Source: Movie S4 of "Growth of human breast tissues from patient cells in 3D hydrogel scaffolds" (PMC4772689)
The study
The authors seed clusters of primary human breast epithelial cells, taken from reduction mammoplasty tissue, into a 3D hydrogel made of collagen I, laminin, fibronectin and hyaluronan, with insulin, epidermal growth factor and hydrocortisone. No stromal cells are added. They follow the structures (organoids) over time by microscopy and staining.

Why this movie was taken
It is one of several time-lapse movies of organoids in the hydrogel, made to look at cell behaviour in living tissue. It shows part of one organoid with ducts, already grown for 8 days when recording began. It is a single greyscale transmitted-light view; no fluorescent marker or colour reporter is described for it, and no hormone or drug treatment is stated. Images were taken every 10 min on a microscope with a heated stage and 5% CO2; playback is 8 frames per second. No clock or scale bar is visible in the first and last frames. The red arrows in the opening frame were added by the authors and are not part of the sample.

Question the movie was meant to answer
Do cells within an organoid and its ducts keep their positions or change them over hours, and if they change, how?

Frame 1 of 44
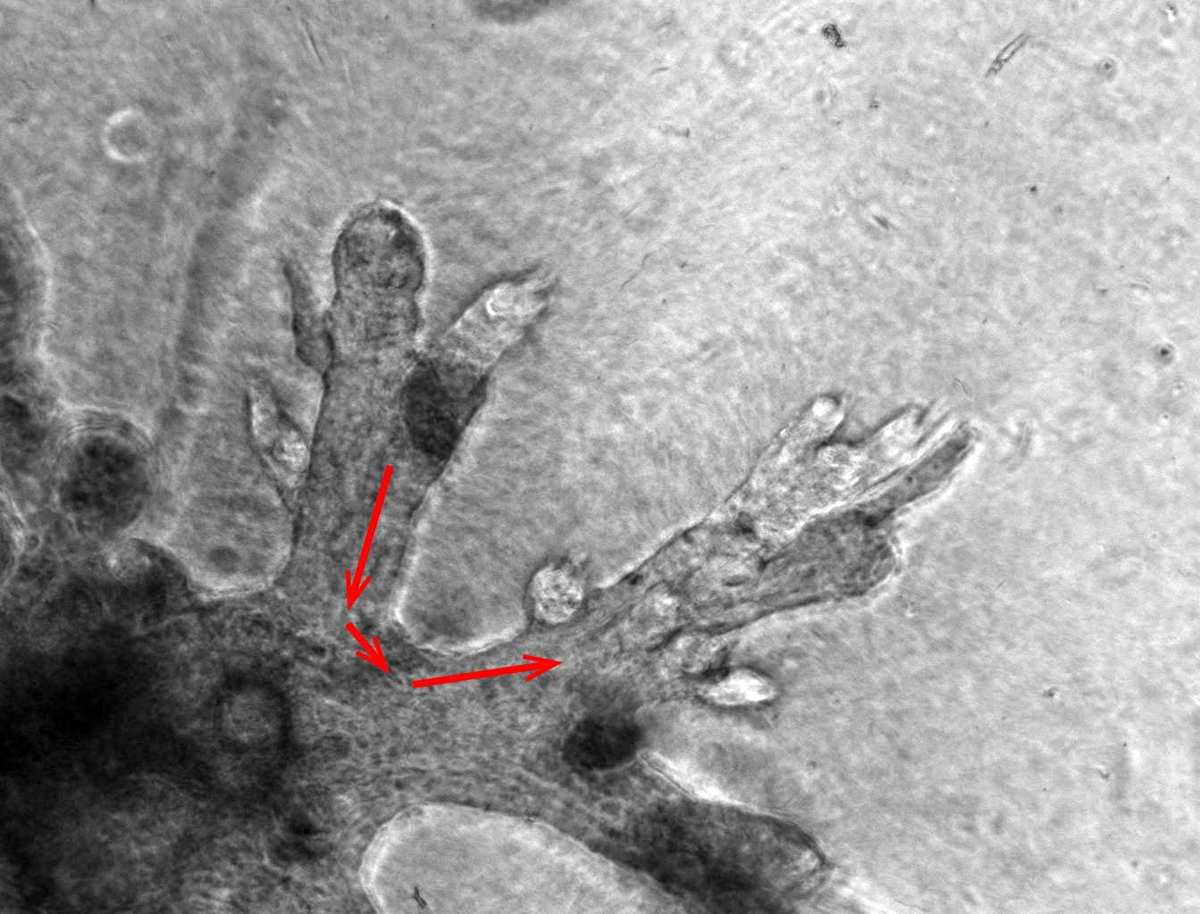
Human breast epithelial cells have built a branched organoid here, with a thick body, nearly opaque because many cell layers block the light, sending ducts into the surrounding gel. In the breast, such ducts have inner luminal cells and an outer basal, contractile layer against the basement membrane; unlabelled transmitted light cannot tell these cell types apart here. With no stromal cells added, the epithelium must build and extend the ducts itself, using the hydrogel's collagen and laminin for grip and the supplied insulin, EGF and hydrocortisone as support.

After 8 days, branching is well advanced. Two main ducts diverge from a broad shared base: one ends in a blunt, rounded tip with narrower side branches, the other splays into several finger-like ends, whose pointed cells are probably leading cells gripping the matrix. Small rounded or spindle-shaped outgrowths along the flanks may be early side buds or individual cells protruding. Fine streaks in the gel could be matrix fibres drawn into line by traction, though a still cannot show pulling.

The experiment asks whether cells hold their places within this tissue. The authors' arrows lead down one duct, around the junction and into its neighbour, suggesting a route for migration; one frame cannot yet show movement.

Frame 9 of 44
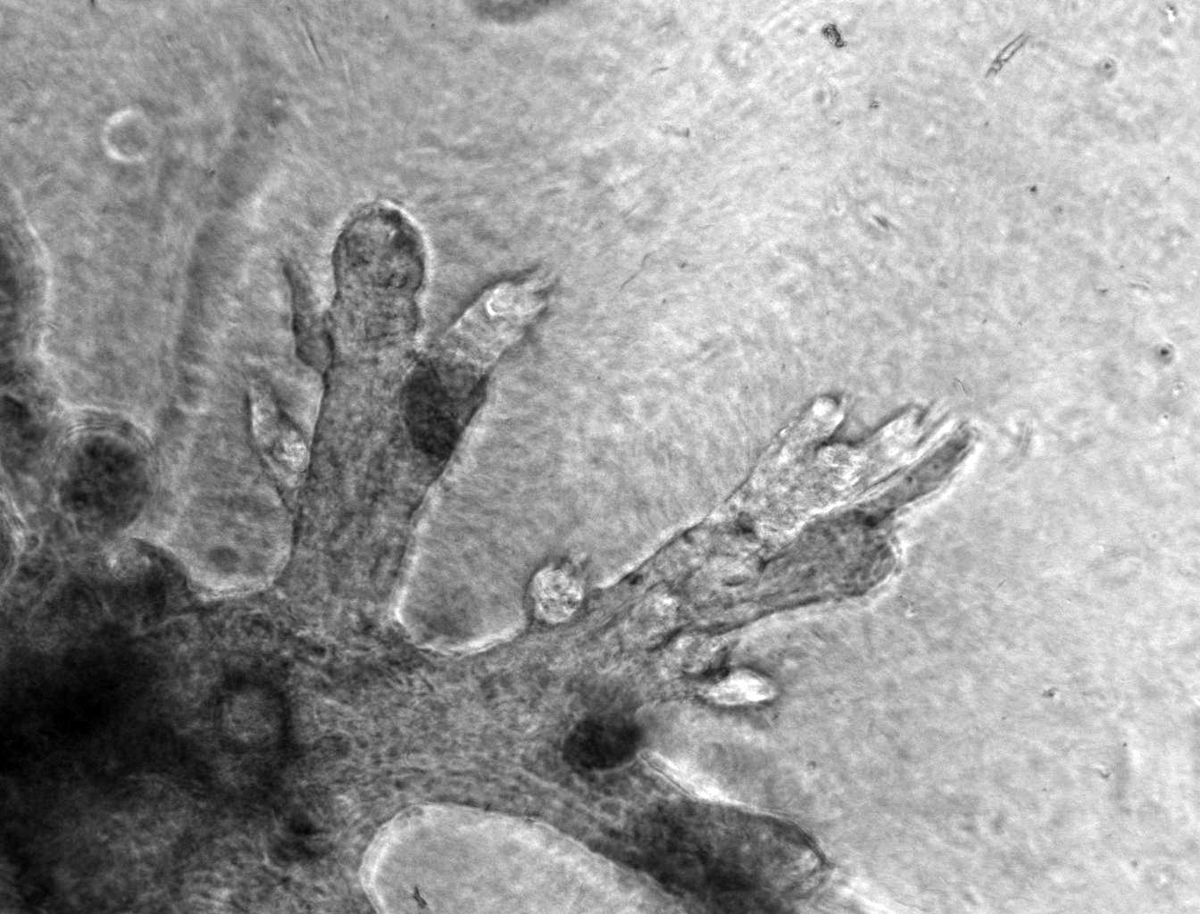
The organoid has not had time to change: the authors held one opening image through these frames to display their arrows, so the ducts, buds, gel and even the fine grain inside the tissue are the same picture. No real time has passed, and this match is not evidence that cells keep their places.

With the arrows gone, the epithelium can be seen to run without a break from one duct, around the curved junction and into the other. Faint streaks run lengthwise in the ducts and across their shared base, perhaps from elongated cells lying along the duct axis. That continuity would let cells pass between ducts without leaving the tissue, but no cell has yet been seen to do so.

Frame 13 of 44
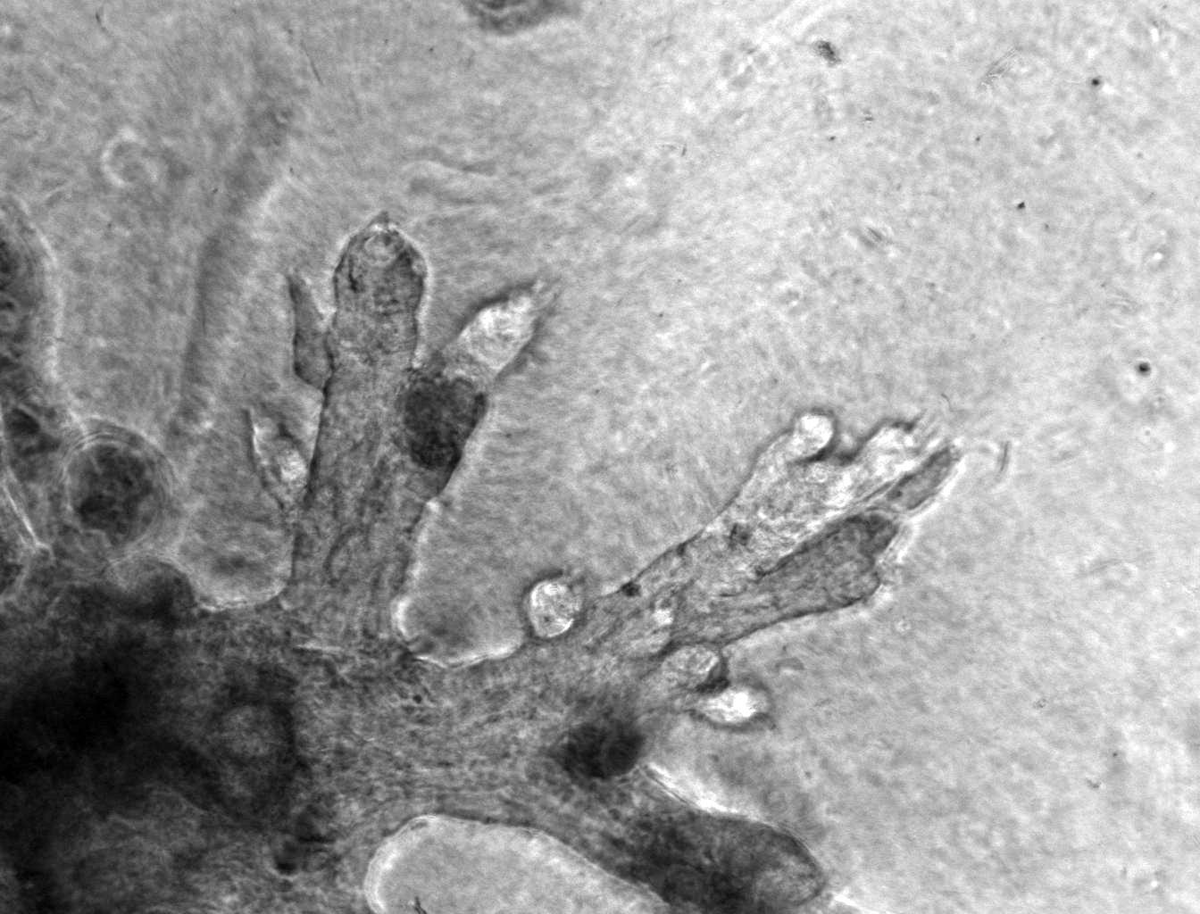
Cells inside the organoid begin to stream, which is the main activity over these 40 min. Across the shared base, the grain slides toward the splayed duct while the gel in the angle between the ducts hardly moves. Within the first duct, the central grain creeps toward the base, more than the gel on the inner side of the duct does. Both motions follow the arrowed directions, but the interval is short and no single cell is resolved.

The duct ends remodel too. At the blunt tip, a small point grows from the rounded front, probably a leading cell pushing a protrusion into the gel. The splayed duct's upper finger instead rounds into a knob on a narrower neck, and a body beside the duct becomes rounded and sharply outlined. Extending at some sites while rounding up at others suggests local switching between actin-driven protrusion and contraction, although a focus shift could sharpen some outlines.

The outer gel moves toward the organoid, faster the farther out it lies, so the matrix is being drawn inward. Cell traction is the likely cause, though gel settling could contribute. Two dark spots in the splayed duct roughly keep their places.

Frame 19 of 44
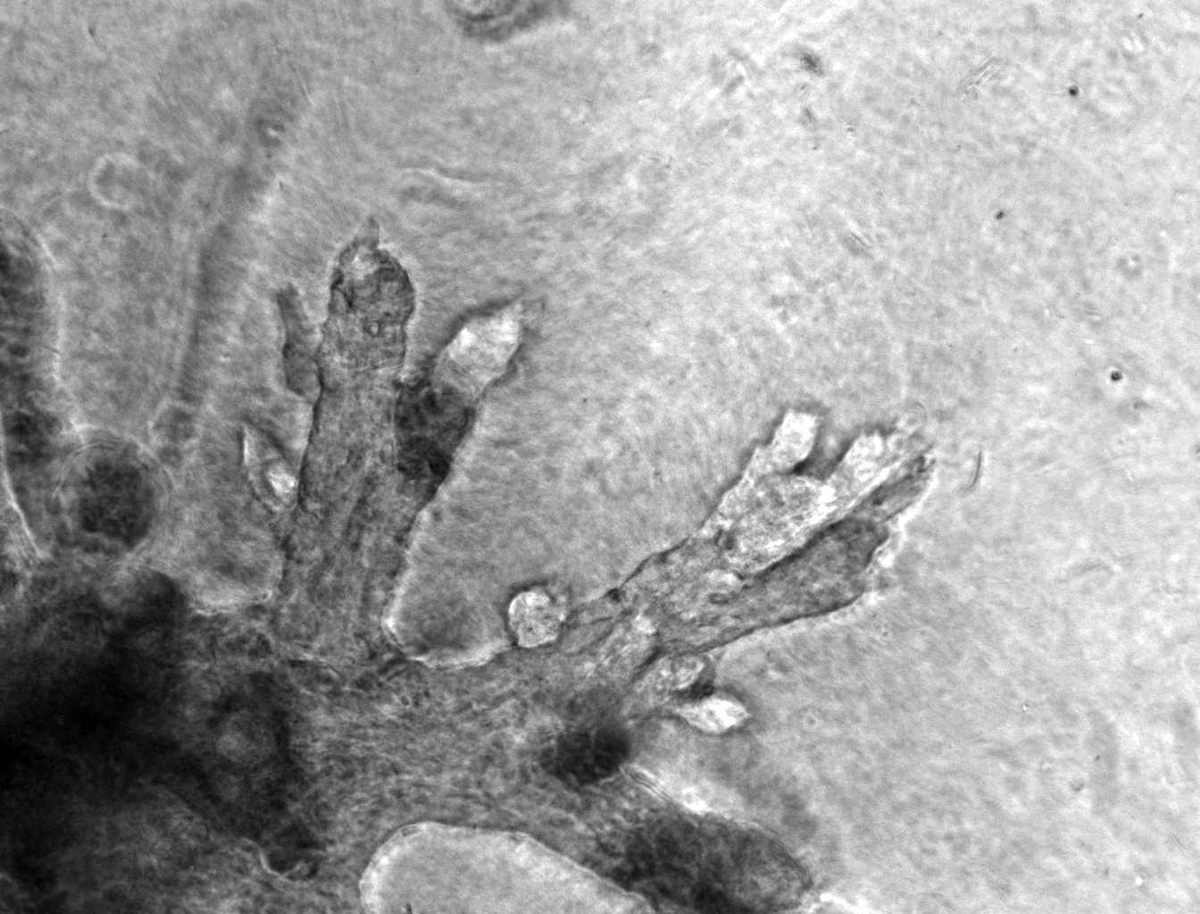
Epithelial cells now stream together along two stretches of the arrowed route. In the first duct, the central grain slides toward the base several times faster than the gel beside the duct, and in the base it slides toward the splayed duct by roughly a tenth of a duct width in the hour. The tissue near the edges lags, so this is cells moving past their surroundings, not a shift of the whole duct. At the corner joining the two streams the grain almost stands still, so passage around the bend is not shown.

The duct ends keep changing shape. The splayed duct's upper knob loses its narrow neck and becomes a broader, blunt finger, so the earlier rounding was reversible. Behind it, the pale tissue gradually gains an outline as an oval compartment, perhaps cells rounding together, though focus could contribute. The other duct's tip tightens into a smaller, darker head while its leading point stays extended. A small pale patch near the splayed duct's base stretches lengthwise, perhaps a cell elongating.

The gel keeps converging on the organoid, more slowly than at first. In other human mammary organoids, inward cell migration in a branch coincides with matrix being pulled toward the organoid [PMC8115695], which fits the first duct here.

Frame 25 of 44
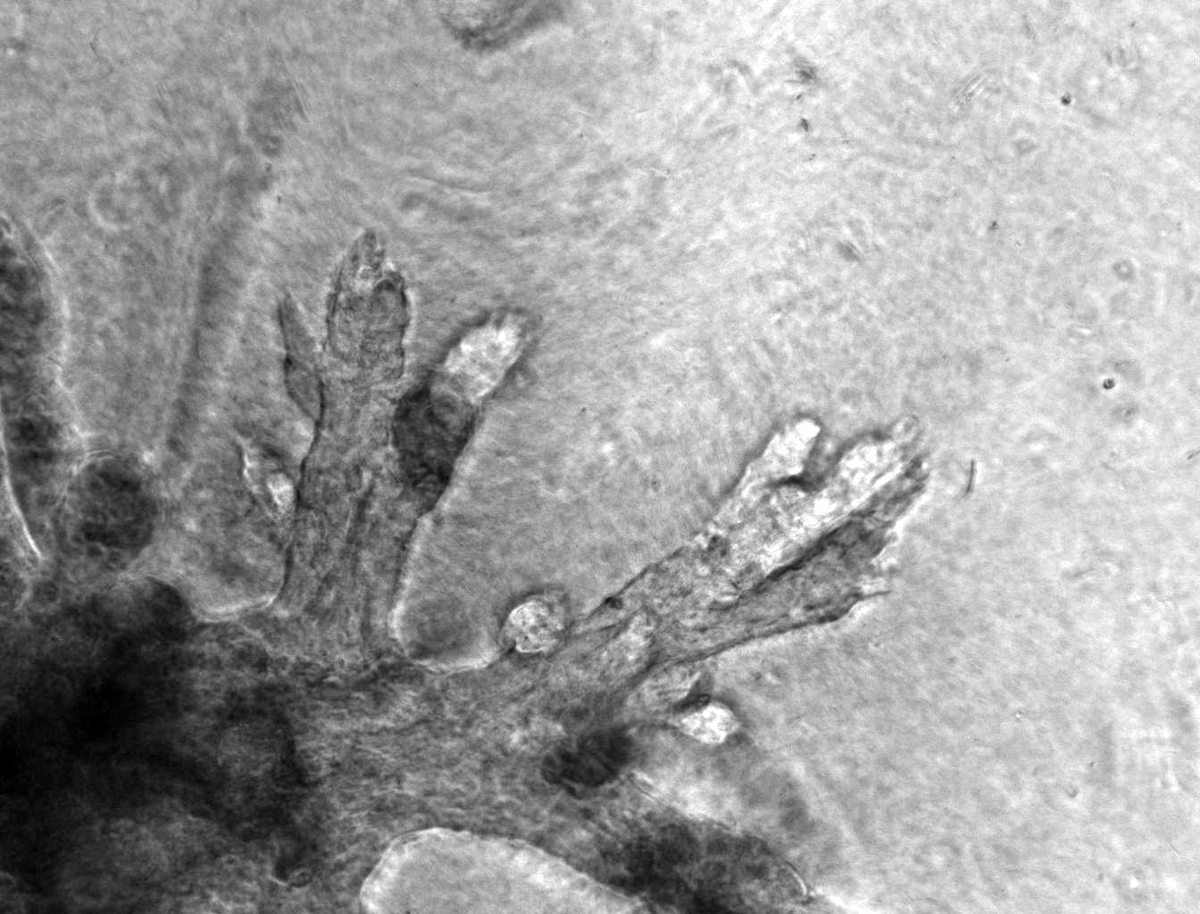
The interior streams hold their directions for another hour: cells in the middle of the first duct keep moving toward the base, and those in the upper part of the base keep moving toward the splayed duct, while the duct's margins and the adjoining gel move little. Slower motion now reaches the root of the splayed duct, but farther out its grain moves little or slightly inward. Cells therefore travel along parts of the arrowed route, although none can be followed from duct to duct.

The duct ends reorganise from rounded to drawn-out shapes while the branch layout holds. At the first duct's tip, the dark head narrows and its thin leading point broadens into a taper, so some cells there hold or extend the front while the bulk behind moves away. The tip gains almost no ground, so this is rearrangement more than elongation. The neighbouring side branch loses its long pointed process and ends more bluntly, showing that protrusions are withdrawn as well as made.

In the splayed duct, the darker lower lobe stretches from a rounded front into a more tapered shape with a small spike at its edge. The pale oval behind the upper finger loses its outline, so it was a passing cell arrangement or a focus effect. The gel still converges slowly on the organoid, consistent with continued traction.

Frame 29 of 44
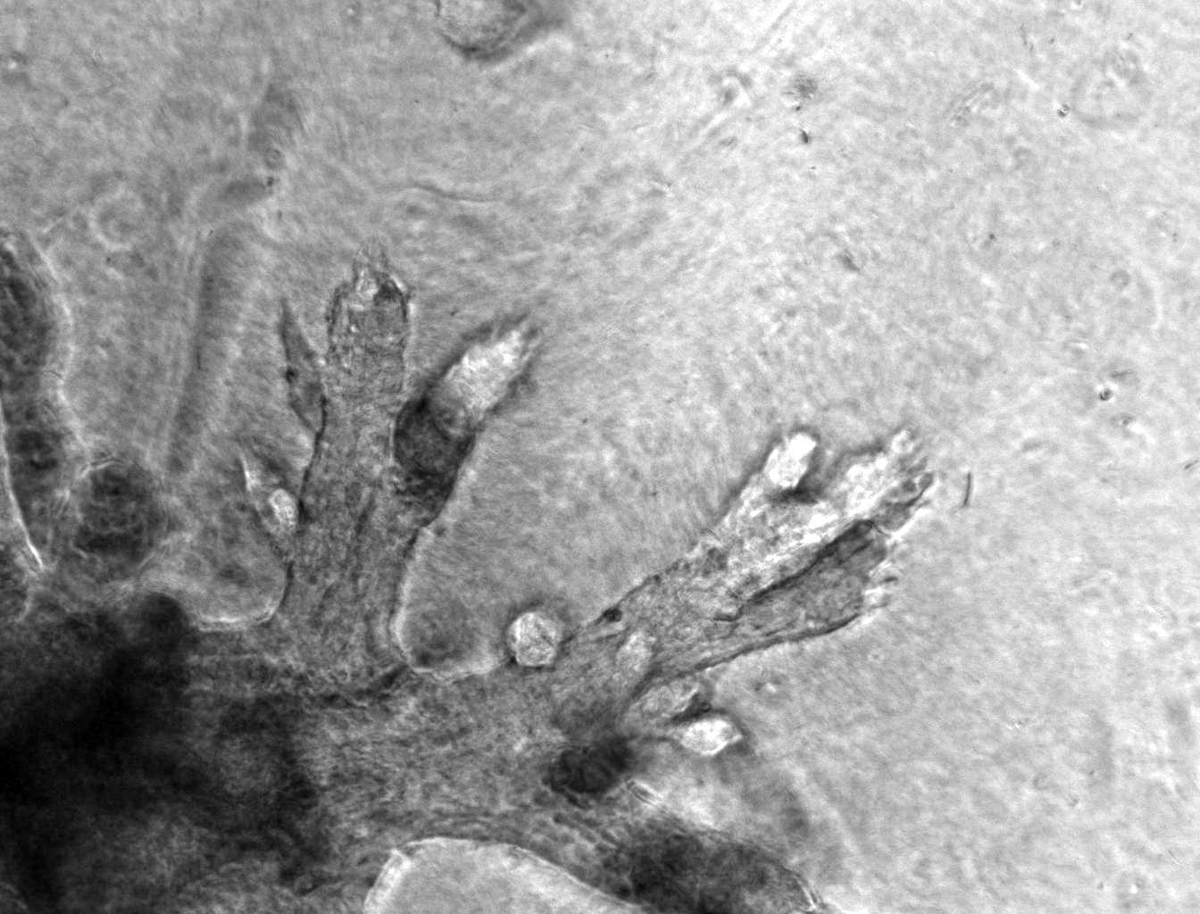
The interior streams slow to about half or less of their previous speed within these 40 min, without reversing. The first duct's central grain still edges toward the base and the base's grain toward the splayed duct. In other human mammary organoids, cells in branches migrate collectively back and forth with brief pauses before reversals [PMC10903482]; this slowing could be such a pause, but no turnaround is visible.

The fronts show several short protrusions, so leading behaviour is probably shared among cells. The first duct's taper pales into a ragged cone without gaining length, partly perhaps by leaving focus. Its thick side branch grows fine spikes again, and the splayed duct's lower lobe replaces its one obvious spike with a few short teeth. The upper finger begins to pinch behind its bright end, perhaps as contraction tightens there.

Near the splayed duct's base, the pale patch narrows and its outer end draws back slightly, while nearby dark spots hold their places. This suggests local shape change.

After the shared drift is allowed for, the outer gel still creeps toward the organoid, only a little more slowly than before, so inward pulling continues.

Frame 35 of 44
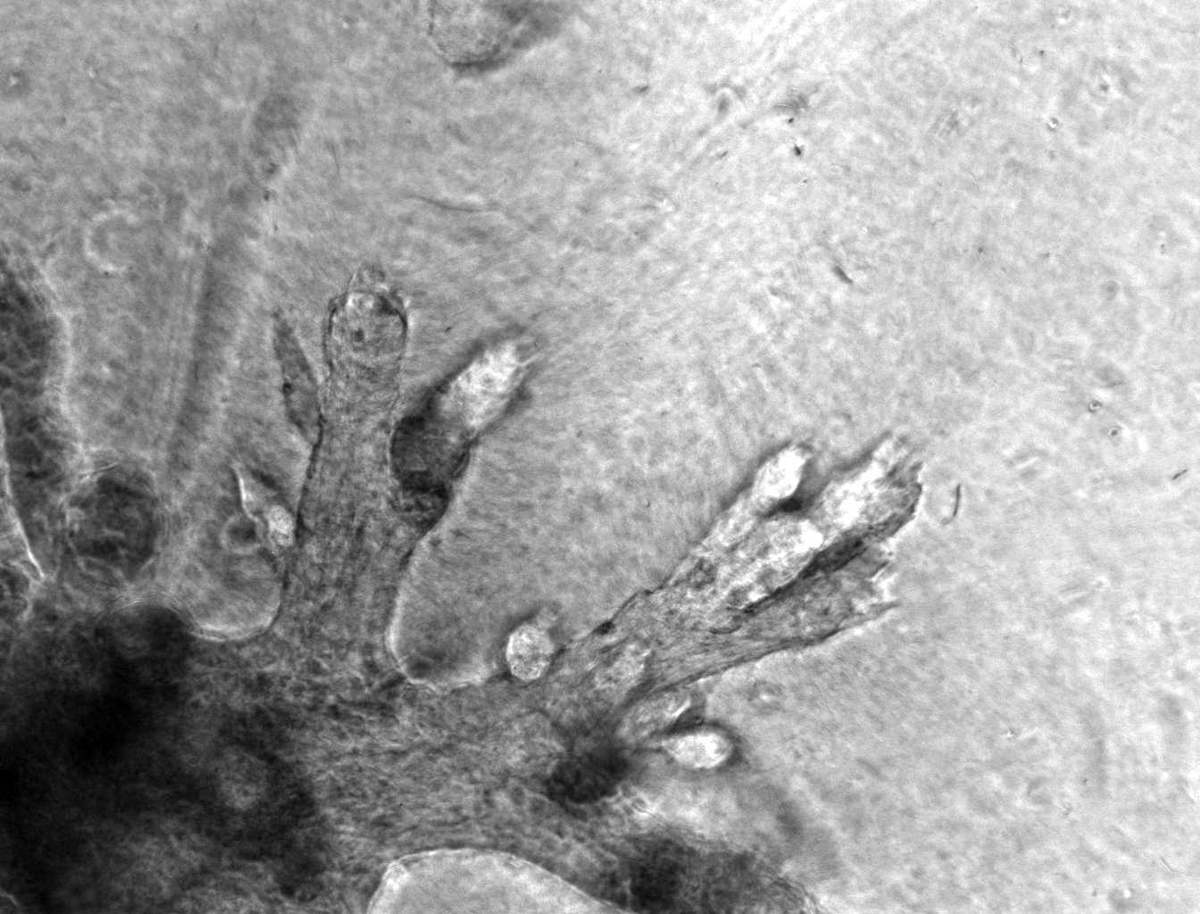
The organoid stays in the slow phase for this hour: grain in the first duct's centre and in the upper base still moves in the arrowed directions, but at about a third of the earlier speed. The gel also continues its slow convergence.

The first duct's head becomes rounder and sits slightly farther back, while its leading point persists ahead of it as a pale, blurred cap. The front has therefore not simply smoothed off; the bulk retreats while some cells remain in front, and the cap is probably leaving focus. The splayed duct's lower lobe keeps a longer point at its lower corner with teeth above, and its upper finger rounds into an oval. Protrusion and rounding thus go on side by side at neighbouring tips.

Behind that finger, the pale tissue gradually regains an oval outline. Its return suggests cells there gather and loosen repeatedly, though focus may contribute. The spindle-shaped bud blunts its outer end but keeps its inner stalk.

Beside the first duct, a faint ring-shaped body appears near the neighbouring opaque lobe and moves up beside the small spiked bud, roughly ten times faster than the tissue stream. It may be a loose, out-of-focus cell; its identity is uncertain.

The pale patch near the splayed duct's base broadens in place, so no cell can be followed into that duct.

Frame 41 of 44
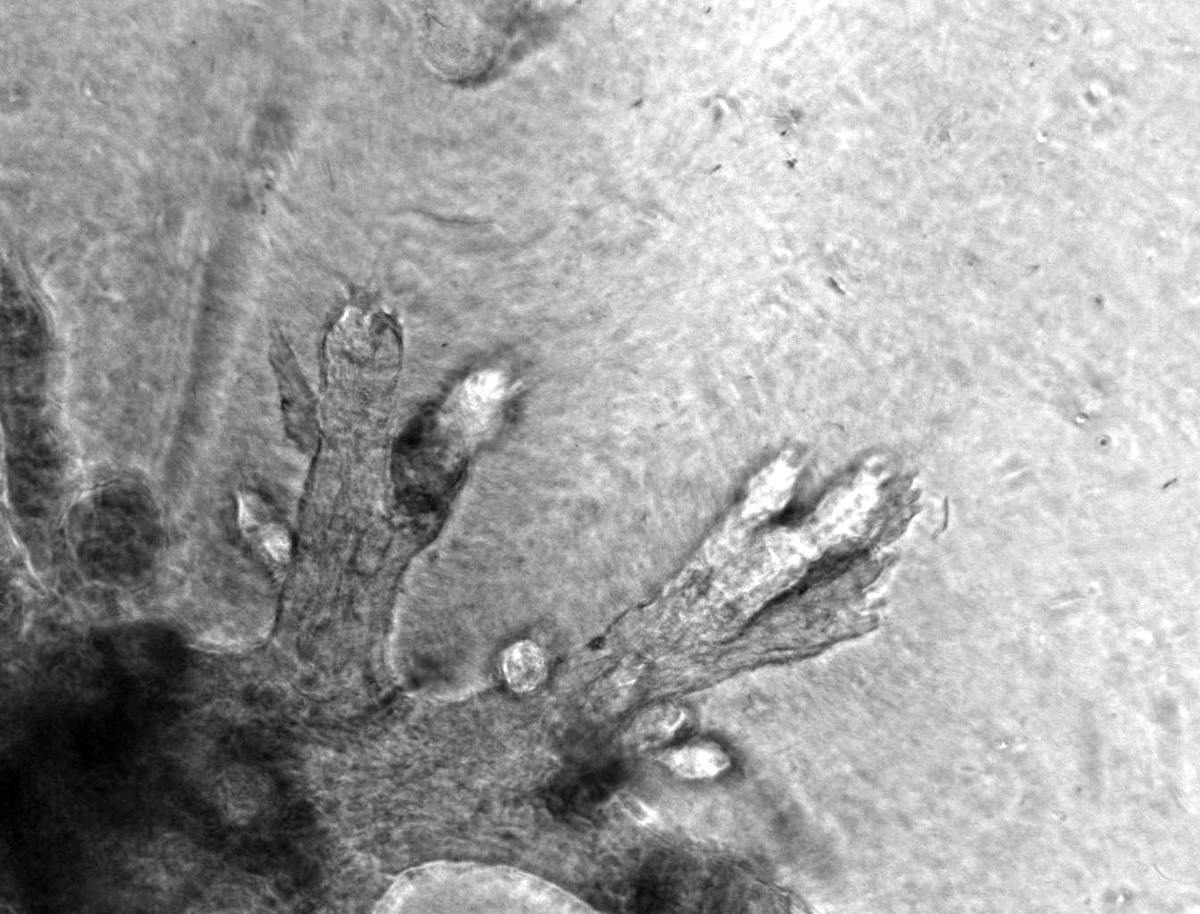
Cells in the base and the first duct keep creeping in the arrowed directions, still slowly and without a reversal, while several fronts sharpen over about an hour. The pale cap on the first duct's head draws out into two fine, diverging spikes, yet the head gains no ground relative to its base. The splayed duct's upper oval lengthens into a finger with a small forked end, and the lobe beside it becomes serrated, probably as several cells extend actin-driven processes. The first duct's thick side branch instead shortens while keeping its spikes, so protrusion and net retraction can occur together.

Behind the upper finger, the pale oval gradually merges with the surrounding tissue again. Near the base, the pale patch fades into small bright streaks without travelling outward. Cells there may be rearranging, but softened outlines elsewhere suggest a focus change. The faint ring-shaped body is no longer distinguishable, so its fate is unknown.

Beyond the shared drift, the outer gel still moves slowly toward the organoid, consistent with sustained traction. The slow stream in the base reaches the root of the splayed duct, but no single cell can be followed along the whole arrowed route.

